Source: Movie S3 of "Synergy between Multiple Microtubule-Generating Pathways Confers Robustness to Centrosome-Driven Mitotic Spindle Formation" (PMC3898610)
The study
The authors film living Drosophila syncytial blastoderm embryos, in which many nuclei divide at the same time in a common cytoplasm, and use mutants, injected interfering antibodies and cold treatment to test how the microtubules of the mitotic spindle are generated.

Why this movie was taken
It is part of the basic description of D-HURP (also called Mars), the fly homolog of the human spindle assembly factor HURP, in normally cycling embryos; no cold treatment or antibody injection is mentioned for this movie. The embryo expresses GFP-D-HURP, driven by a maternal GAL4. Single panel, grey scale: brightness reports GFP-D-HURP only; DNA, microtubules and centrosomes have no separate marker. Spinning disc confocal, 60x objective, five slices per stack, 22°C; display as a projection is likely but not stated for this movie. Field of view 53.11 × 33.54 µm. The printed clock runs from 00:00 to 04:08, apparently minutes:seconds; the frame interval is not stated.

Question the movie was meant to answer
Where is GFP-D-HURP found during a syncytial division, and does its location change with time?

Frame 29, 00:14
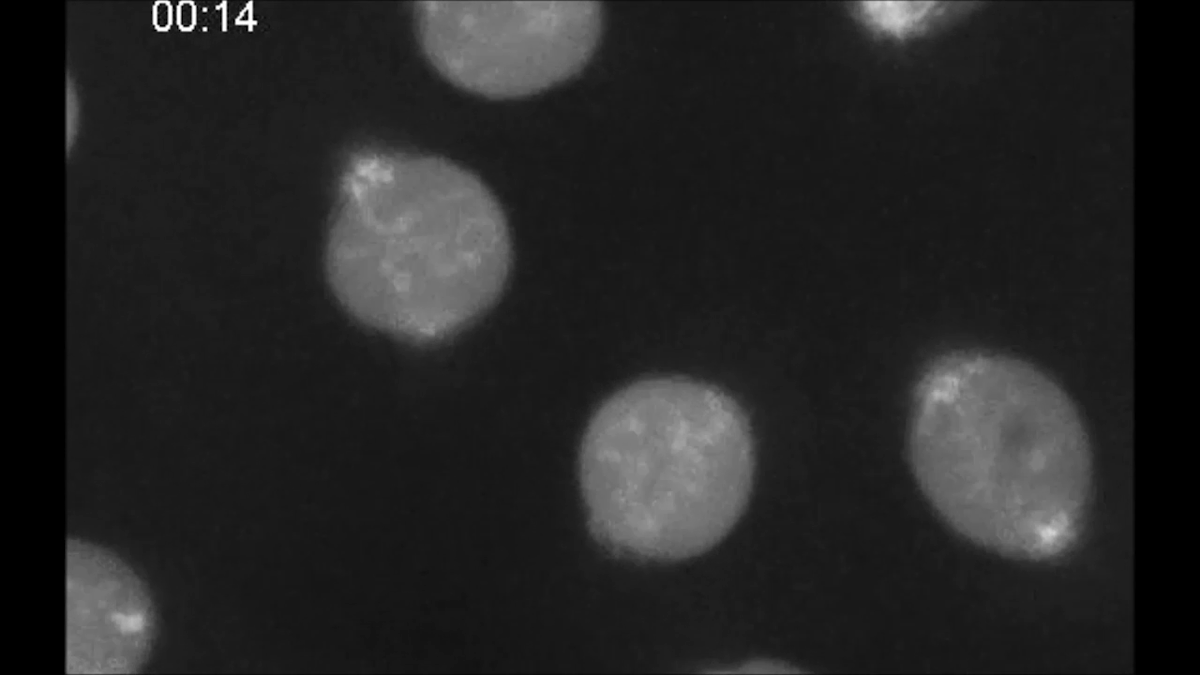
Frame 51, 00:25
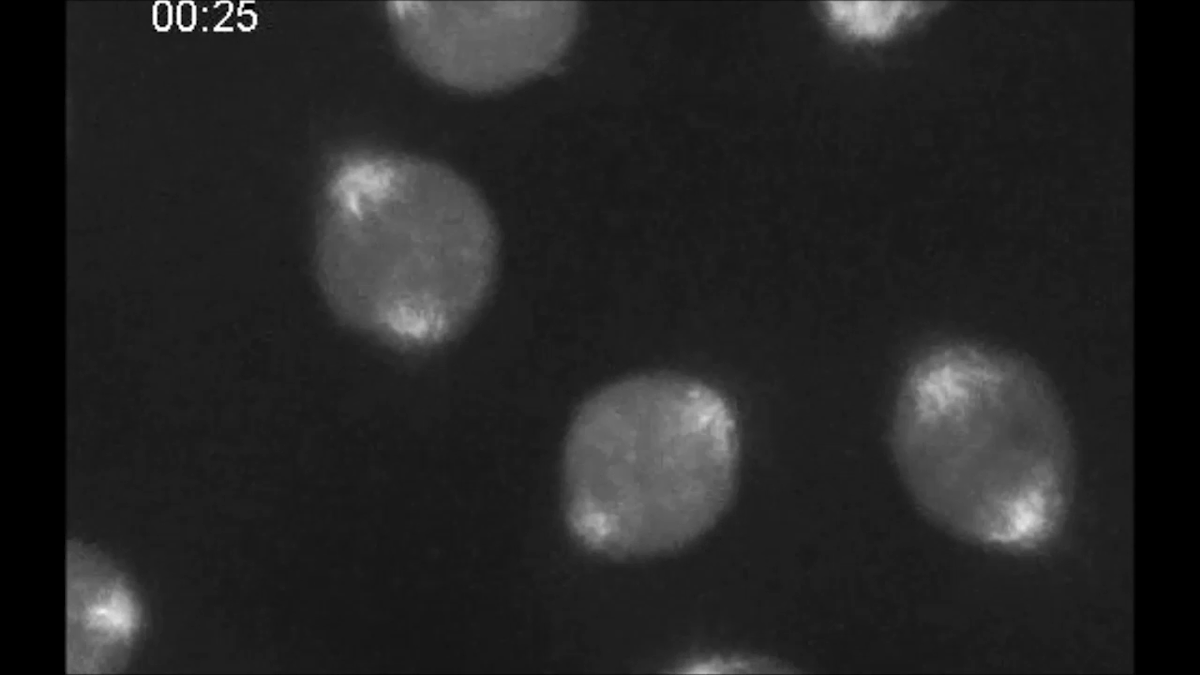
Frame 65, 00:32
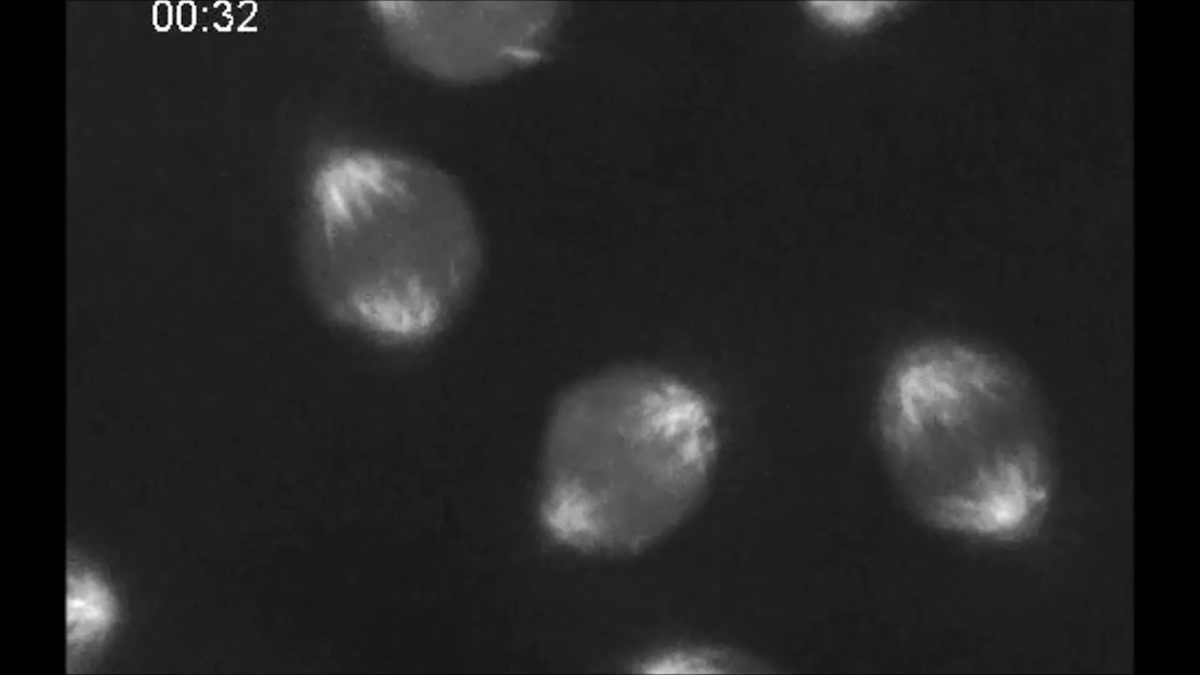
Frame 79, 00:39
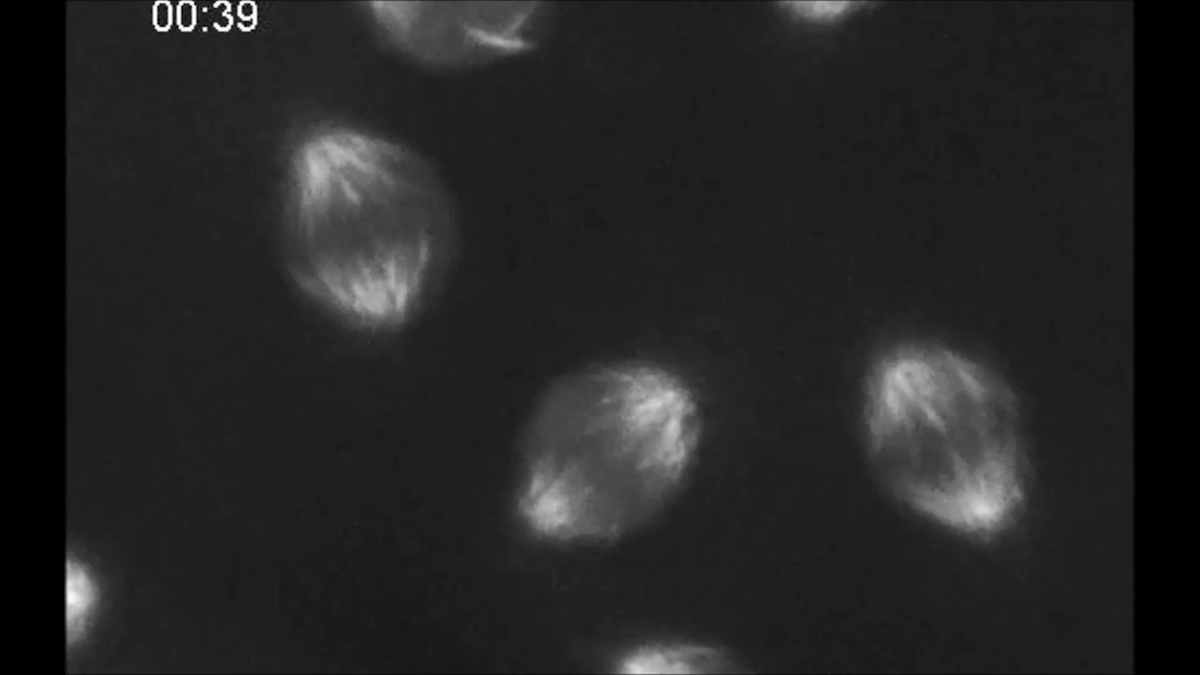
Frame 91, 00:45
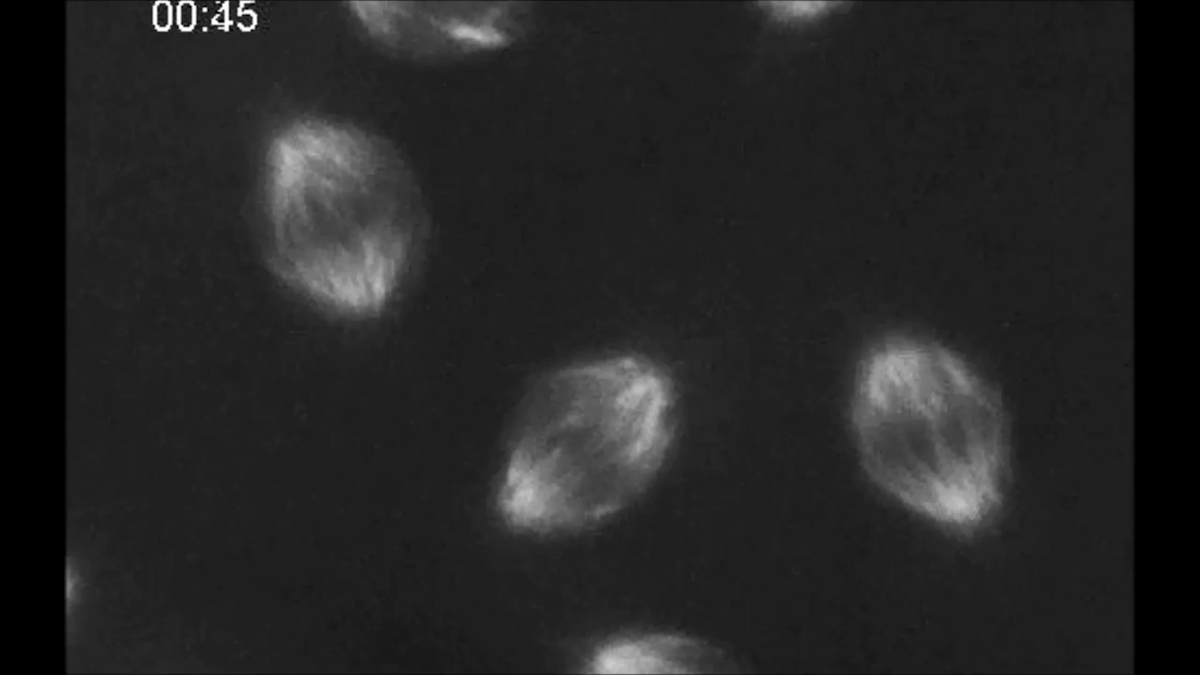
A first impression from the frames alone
A nucleus that entered mitosis early may be the one that leaves it last. Frames: at 00:14 the nucleus at the lower-left edge already has a bright polar D-HURP cluster, while the central nucleus has none. It then drifts out of view. At 03:50–03:56 a spindle enters at the left edge with parallel bundles and dark slits. It shows a D-HURP-poor midzone only by 04:08, when its neighbours already have compact telophase bodies. Inference: these are probably the same nucleus. Its offset from the central nucleus is similar at both times, and the faint object at the upper-left edge also keeps roughly its offset from the left spindle. If so, the order of entry is not the order of exit, and a simple wave delay does not explain the lag. A local metaphase delay, for example through the spindle checkpoint, is a guess. The notes treated the lag only as a mitotic wave.

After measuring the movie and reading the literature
One edge nucleus probably exits mitosis unusually late
In one fly embryo, one nucleus cut by the picture edge looks average in its time of entering division, and what is probably the same nucleus comes back into view some 25 to 60 seconds behind its neighbours in finishing; it was out of sight for three minutes, so neither its identity nor the cause is proven.

The decisive test, tracking this nucleus through the three minutes it was outside the picture, cannot be run. What follows rests on one nucleus in one embryo.

Neighbouring nuclei in the syncytial embryo normally enter and leave mitosis in nearly the same order. The first reader suggested that a nucleus at the lower-left edge entered early and left last.

'Early' is overstated. Its D-HURP pole cluster appears at 15 s, second of five timed nuclei, before the central one (21-25 s) and the top one (33 s), but level with or behind the right one. By loss of the diffuse nuclear pool it is level with the central nucleus, the slowest of the other three measured. Its entry was average.

'Late' is seen but misdated. The spindle that enters at 3:45 brings its midzone into the field at about 4:03, already D-HURP-poor, so 'only by 04:08' reflects the field edge. Its width near the gap at 245-248 s matches the left and central spindles at about 200 s; all four of their halves are far narrower by then. That gives about 50 s. Other measures are weaker: half length does not discriminate, outer width differs little from one central half, and midzone contrast allows only about 25 s.

Identity is probable, about 85%. Five tracked neighbours predict its place within 1.2-3.0 µm, but known nuclei are missed by up to 6.4 µm, against a smallest spacing of 13 µm.

If it is the same nucleus, a fixed delay behind one wave does not explain it. The cause is untested. Among three spindles seen whole at entry, the left one cleared its midzone 11 s after the central one despite slightly earlier clusters, though it was clipped by then. The other left-edge object looks broad at the end, but is out of focus. Both hint at slower exit on the left, and a checkpoint delay of one nucleus remains possible. There is no DNA or kinetochore marker.

In the one other testable movie, untreated EB1-GFP, none of four measurable nuclei was late.

The source passages read and Figure 2B do not report timing differences. The nearest paper opened reports identical metaphase and anaphase wavefronts (PMC3813724). Single-nucleus anaphase delays are, from memory, already described. Stack timing in Methods conflicts with the clock, so durations are uncertain. This is a weak lead, not a result.

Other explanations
1. Delay of this single nucleus, by checkpoint or chromosome problem (about 20%, untested). For: probable longer mitosis than N1, N2 and N3 (about 155-165 s). Against: UL may be late too; no visible spindle defect; no marker.
2. Different nucleus (about 15%). For: three minutes unseen; leave-one-out error up to 6.4 µm. Against: prediction misses LL by only 1.2-3.0 µm, spacing is 13 µm or more.
3. Same nucleus, but truly entering as late as N2, so partly an ordinary wave lag (about 15%). For: diffuse pool lost as slowly as in N2. Against: cluster plain by 12-15 s, and N2-like entry still leaves the lag.
4. Edge or focus artefact alone (about 5%). For: the stated clearing time is an edge artefact. Against: broad, slit half-spindle is in focus while N1, N2 and T have narrow or compact ones.

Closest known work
Nearest opened: PMC3813724 (passages). Metaphase-onset and anaphase-onset wavefronts in syncytial embryos have identical patterns and speeds. Same: exit gradients across neighbours, with nuclear displacement. Left as new: at most one probable nucleus whose exit lags more than its entry.
PMC3616919 (abstract opening only, not opened): divisions after cycle 7 run in waves from the poles.
PMC3898610 (source, opened): same movie, timing not discussed in the passages read.
Sullivan and colleagues, 1993, anaphase delays in individual nuclei of the syncytial embryo: from memory, not found in searches, a lead only; if as remembered, little is left as new.

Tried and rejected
Threshold tracking split late spindles; straightened axis profiles replaced it. Percentile entry timing failed for edge-cut nuclei, replaced by pole and off-pole measures. First mmc2 script seeded on poles, discarded, redone with hand-placed centres. Width curves for clipped T and TR gave no clean anaphase time. UL could not be staged because of defocus; its claimed constant offset from the left spindle was not tested, since its start centre is extrapolated from a sliver. Half length was dropped as a stage marker because it does not discriminate.

